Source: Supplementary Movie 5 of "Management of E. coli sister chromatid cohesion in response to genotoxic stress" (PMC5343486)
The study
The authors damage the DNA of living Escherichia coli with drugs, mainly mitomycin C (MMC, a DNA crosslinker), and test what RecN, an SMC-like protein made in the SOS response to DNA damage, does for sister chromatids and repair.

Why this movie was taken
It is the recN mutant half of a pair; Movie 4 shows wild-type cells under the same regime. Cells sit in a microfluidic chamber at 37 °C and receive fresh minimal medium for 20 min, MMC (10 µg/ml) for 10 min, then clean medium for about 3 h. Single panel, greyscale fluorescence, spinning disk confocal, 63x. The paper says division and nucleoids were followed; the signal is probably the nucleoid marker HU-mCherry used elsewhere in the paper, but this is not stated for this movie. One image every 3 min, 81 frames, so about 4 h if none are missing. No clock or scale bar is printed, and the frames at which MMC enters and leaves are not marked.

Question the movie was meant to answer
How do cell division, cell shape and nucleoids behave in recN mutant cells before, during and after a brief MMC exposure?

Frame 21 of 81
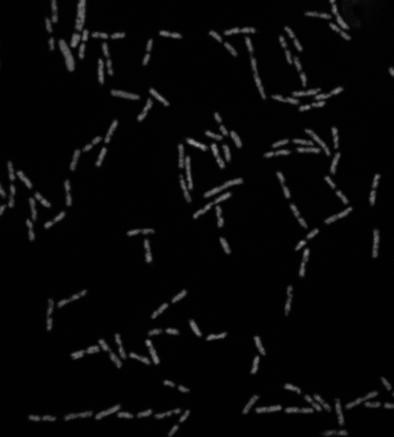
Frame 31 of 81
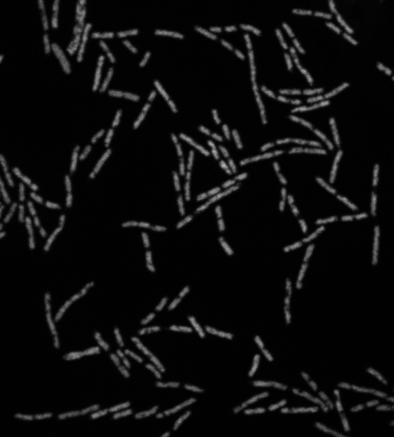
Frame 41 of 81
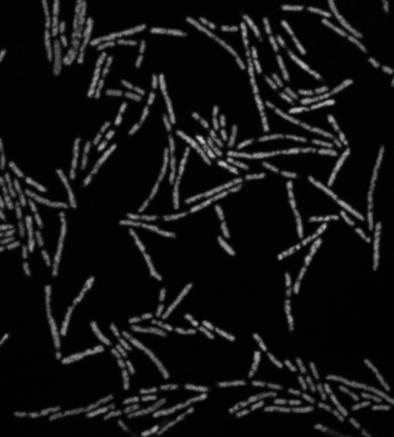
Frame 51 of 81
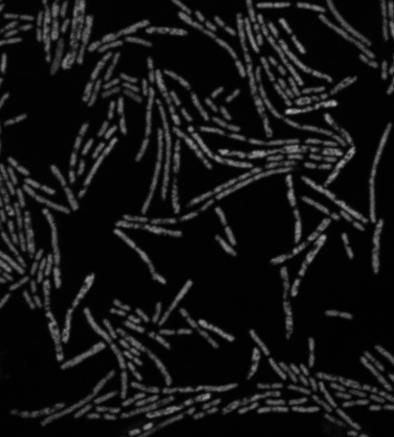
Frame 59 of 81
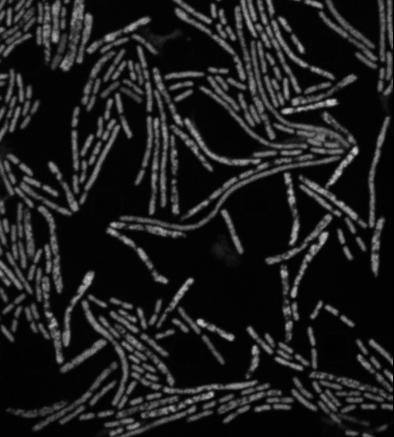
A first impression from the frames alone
The first cell to filament stops extending and is probably one of the last to burst. Seen: this cell already has a long, nearly continuous DNA strand by about frames 19-21, when most neighbours are still short. Its free tip then stays nearly in place from about frame 42 to 80, the strand becomes broader and dimmer, and in frame 81 it is replaced by web-like residue. Inference: early filamentation, growth arrest, widening and lysis may be successive stages in one cell, lasting about three hours. Identity through the crowded bundle is inferred from the tip position.

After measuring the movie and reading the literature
Longest damaged bacterium keeps growing, widens, then bursts
After a short pulse of a DNA-damaging drug, one bacterium lacking the RecN repair protein becomes the longest in view, slows without clearly stopping, widens along its lower half and probably bursts in the last frame, and in this one field the longest cells burst more often than the rest.

Three things limit this finding. The claimed growth stop is contradicted by measurement, widening is not specific to cells that die, and the cause cannot be tested with one DNA-marker channel.

What is seen is one recN mutant bacterium, 1 of 1 tracked in full. It starts with two nucleoids and 27 px, and at frame 33 measures 112 px while the next longest object is 71 px. Its DNA gaps close by about frame 29, later than stated. The first reader watched the lower tip, which slows. The upper tip keeps moving, and length rises from 112 px at frame 41 to 146 px at frame 66, where it meets the image edge. Early growth was not unusual: 4.15-fold by frame 41, against 4.0-fold for the area of all cells. The cell stood out because it did not divide. Later it fell behind, 5.2-fold against 6.95-fold at frame 60.

Its lower half broadens from 5 to about 8 px and its relative brightness falls from 1.56 to about 1.1. The median width of the whole strand hardly changes to frame 66. Between frames 80 and 81 a void and web residue replace it. Displacement in that interval is normal, so this is not a splice. The lower tip is followed throughout; the upper half is crowded after frame 70 and automated tracing failed there.

I then asked whether other cells follow the same course. Of the ten longest strands at frame 33, six lysed, three persisted and one was unresolved. At most eight lyses came from the other 146 objects (Fisher p about 3e-5). The test is post hoc and by eye, and objects are not whole cells, but it contradicts my earlier statement that length is unrelated to lysis. Length does not give early lysis: the longest strand lysed last, and two short cells lysed at frames 55 and 58. Widening does not separate fates either: filaments 3 and 9 become very wide and survive.

The wild-type movie also has filaments and lysis residue, so neither is peculiar to recN. Figure 5b of the source plots filamentation and lysis lineages for this experiment. In it the first three filamenting lineages survive, while the lysed ones had filamented. Nearest outside the source, PMC10714372 reports recN filamentation in mitomycin C.

What remains is one length-and-width history and a tentative length-lysis association in one field. SOS control, true cell width and septation are inferred or untested.

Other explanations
1) Chain of two or more cells: for, gaps at f13-25 and f53-74; against, f25 gaps fill by f29 and both halves vanish together; 0.2. 2) Another cell at the tip late: against, continuous tip f62-80; 0.1. 3) Contact or crowding slows the free tip: for, the bundle closes in from about f45 and the tip is pushed back; 0.5 as contributor. 4) Nucleoid spreading in a cell of unchanged width: not excluded by a DNA marker; 0.25. 5) Display or focus change in f81: brightness changes but a void opens; under 0.05. 6) Length does not matter for lysis: against, 6 of 10 longest vs at most 8 of 146 others, Fisher p about 3e-5. Weak test: post hoc, by eye, objects are nucleoid strands not cells and some divide. For, short cells lyse too and earlier: one about 30 px at f33 lysed at f55, one about 20 px at f58 (hand-read), and the longest cell lysed last. About 0.3. My first report said early length does not predict lysis; the full count contradicts that, except that it does not predict EARLIER lysis.

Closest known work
Nearest: PMC5343486 (source, opened), same experiment, filament-then-lysis lineages in Fig 5b; what is left is the length and width track of one cell and a by-eye length-lysis count. PMC10714372 (opened): MMC-treated recN cells filament with fragmented nucleoids; no lysis time course in passages read. PMC6414640 (opened): E. coli after ofloxacin filament extensively and survivors divide, so long filaments are not doomed; other drug, wild type. PMC10896071 (opened): filamentation, spheroplasts and explosive lysis in Pseudomonas with levofloxacin; other species. PMC12482147 (opened): KilR blocks division and elongation and alters shape, SOS-independent; not tested here. PMC9233674 (abstract only): some infection-related filaments do not survive.

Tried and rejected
Growth arrest from f42. Time gap or splice before f81. Identity swap at the tip. Automated trace of the upper half after f70 (jumped). Widening as specific to lysing cells: median/p90 width goes 4.7/5.2 to 6.0/8.0 (label 4, lysed), 4.5/5.1 to 5.0/7.5 (6, lysed), 4.7/4.9 to 4.8/6.7 (10, lysed), but 5.1/5.5 to 7.0/9.0 in survivor 9; other survivors change less. Some masks merged with neighbours or covered only part of a cell, so these are rough. My earlier claim that length is unrelated to lysis was withdrawn after the count.

